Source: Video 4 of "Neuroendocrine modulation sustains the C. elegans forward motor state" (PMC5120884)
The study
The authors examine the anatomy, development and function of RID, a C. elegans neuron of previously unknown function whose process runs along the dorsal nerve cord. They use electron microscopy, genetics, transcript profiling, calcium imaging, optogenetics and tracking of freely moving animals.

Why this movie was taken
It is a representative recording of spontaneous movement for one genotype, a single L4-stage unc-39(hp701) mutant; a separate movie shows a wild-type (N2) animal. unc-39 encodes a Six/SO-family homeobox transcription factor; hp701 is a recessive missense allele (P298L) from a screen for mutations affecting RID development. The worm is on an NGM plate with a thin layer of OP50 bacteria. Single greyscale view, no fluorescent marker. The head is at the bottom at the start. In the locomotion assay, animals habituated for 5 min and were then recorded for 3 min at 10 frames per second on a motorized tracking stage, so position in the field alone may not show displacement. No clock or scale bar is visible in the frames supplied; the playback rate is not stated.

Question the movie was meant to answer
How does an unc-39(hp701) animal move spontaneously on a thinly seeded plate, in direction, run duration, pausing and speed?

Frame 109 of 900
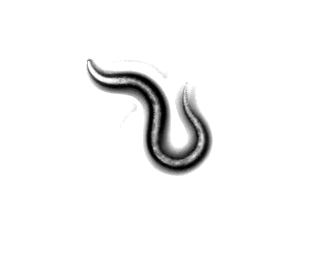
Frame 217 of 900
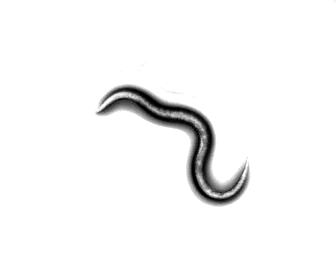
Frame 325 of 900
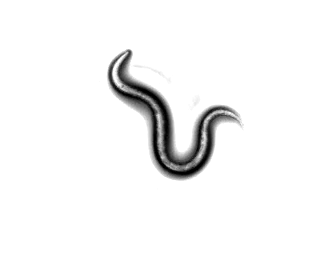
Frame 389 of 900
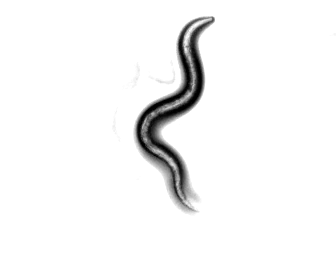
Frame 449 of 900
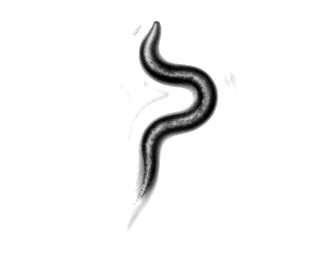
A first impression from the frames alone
The side of the head hook after a reversal predicts whether the next forward run lasts. Frames: traced tail to head, the anterior hook after the reversals ending near 39, 311, 643 and 837 curves clockwise (frames 59-84, 325-355, 652-697, 849-874). Each is followed by one of the longer runs, the last cut off by the movie end. After the other three reversals the hook is counterclockwise (183-207, 257-281, 602), and each time the worm soon backs up again. The split is seven for seven. Established: worms crawl on their sides, so screen side maps to dorsal or ventral unless the animal rolls, and omega turns are mostly ventral. The omega turn here is on the clockwise side. Inference: clockwise is probably ventral; ventral turns may complete a reorientation and release a run, while dorsal restarts abort. Head-turn neurons and forward-state maintenance might then be linked, giving a source of short runs other than uniformly weak forward drive. The pattern was found after the fact in one animal.

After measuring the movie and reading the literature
Head-hook side and run length: fragile seven-event pattern
In one slow mutant worm the side of the first nose bend after each of seven reversals lines up with whether the worm crawls on or soon backs up, but the match holds for under half of reasonable ways to measure the bend, was not reproduced in the one other movie with reversals, and its cause is untested.

The tests that would decide this claim either failed or cannot be run. No second unc-39 movie exists here, the ventral side cannot be identified, and rolling cannot be excluded. The two tests that could be run, changing how the bend is measured and looking in another reversing worm, both came out against it.

What is seen: this worm backs up seven times. I traced its midline and followed its body wave. Taking the bend close to the nose in the first 12 frames after each reversal, four exits (38, 311, 646, 837) bend to one side and precede runs of 112, 235, 172 and at least 63 frames; three (170, 246, 583) bend to the other and precede runs of 36, 44 and 32. That is 7 of 7, as the first reader said. But of 100 combinations of body region and time window only 44 give it. Every failure involves 311, which leads to the longest run: its neck is still bent the 'wrong' way while the nose has turned. By about frame 345 the neck has followed. A perfect split by an unnamed side has chance 2/35, and the feature was chosen afterwards.

Two of the three short runs are near-stalls sandwiched between two reversals, so the seven events are not independent; the third, 170-206, is a genuine short run and does not fit the stall account. The flp-14 worm hooks to the same screen side in 3 of 3 exits, then runs for 31, 111 and at least 185 frames. It is another genotype, so this limits the claim without refuting it for unc-39. Wild type never reverses. Neither hook depth nor preceding reversal length does better as a predictor.

The simplest account, which is inference, is stop-and-start reorientation in a worm with weak forward drive, plus coincidence. The paper reports short runs, pauses and frequent restarts in unc-39. It prints signed curvature plots of ten such worms without asking about side. One coil lies on the long-run side, and such turns are usually ventral, so a ventral label is a guess from one event.

The nearest framework I opened treats reorientation as chains of reversals and dorsal or ventral turns; others show that turning suppresses evoked reversals and that distinct neurons mark dorsal and ventral turns. I did not find run survival by restart side in the passages read. Scoring the raw tracks behind Fig. 5-supplement 1 with the ventral side marked would settle it. All of this concerns one animal.

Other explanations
(1) A ventral restart completes the turn and releases a run, a dorsal one aborts (the reader's account), about 10%. For: the only coiled turn (1 of 7 exits, frames 661-731) is on the long-run side, and omega and delta turns go through the ventral side (PMC5030097). Against: vulva not resolved; flp-14 shows no split; window-dependent. (2) Turning itself suppresses reversals, whichever side, about 12%. For: turning neurons reduce evoked reversals (PMC10617738). Against: the two deepest hooks (+13.1, +10.6) precede short runs. (3) Tracking or head-tail error, about 4%. Head was set by hand at the start and after the coil; checked by eye in 16 frames. (4) A roll changing which body side faces which way, about 4%: not excluded. Straightened-texture asymmetry repeats at r=0.87 between halves of N2 and of flp-14, but only -0.20 to 0.44 between pre-coil and early post-coil segments here, where illumination or focus changes.

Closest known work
Nearest opened: PMC11317559, runs and pirouettes as chains of reversals and turns, with dorsal turns, deep ventral delta turns, and reversals with shallow omega turns as separate pirouette states. Same: stop-start reorientation, split by turn side. Left as new: whether restart side predicts run survival in an RID-deficient worm. PMC13246447 (opened at passages): neurons for dorsal and ventral post-reversal turns; longer runs beforehand do not improve turn direction; run survival by turn side not in passages read. PMC10617738 (opened): turning suppresses evoked reversals, not split by side. PMC7014571 (opened): SMDV or SMDD mark ventral or dorsal post-reversal turns. PMC5030097 (opened): ventral omega and delta turns. PMC8570696 (opened): reversal-omega and pure reversals differ; forward runs exponentially distributed, so short and long runs are expected. PMC7338056: abstract only.

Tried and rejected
Tests needed: repeat in other unc-39 or RID-ablated worms (no movie available), ventral side (vulva unresolved at 336x256), no roll (inconclusive), robustness to measuring window (came out against: 44 of 100), repeat in another movie with reversals (came out against: flp-14). Other predictors that failed: preceding reversal size (45.0, 44.4, 25.4 %L before short runs; 24.5, 26.8, 40.5, 21.7 before long), hook depth, anterior bend before reversal onset (-5.7, +3.2, +2.3, -1.9, +6.7, -0.4, +2.4). A half-wave reversal forcing the hook to alternate fits 583 to 646 roughly (+7, -40 %L) but was not general. No repeated frames found.

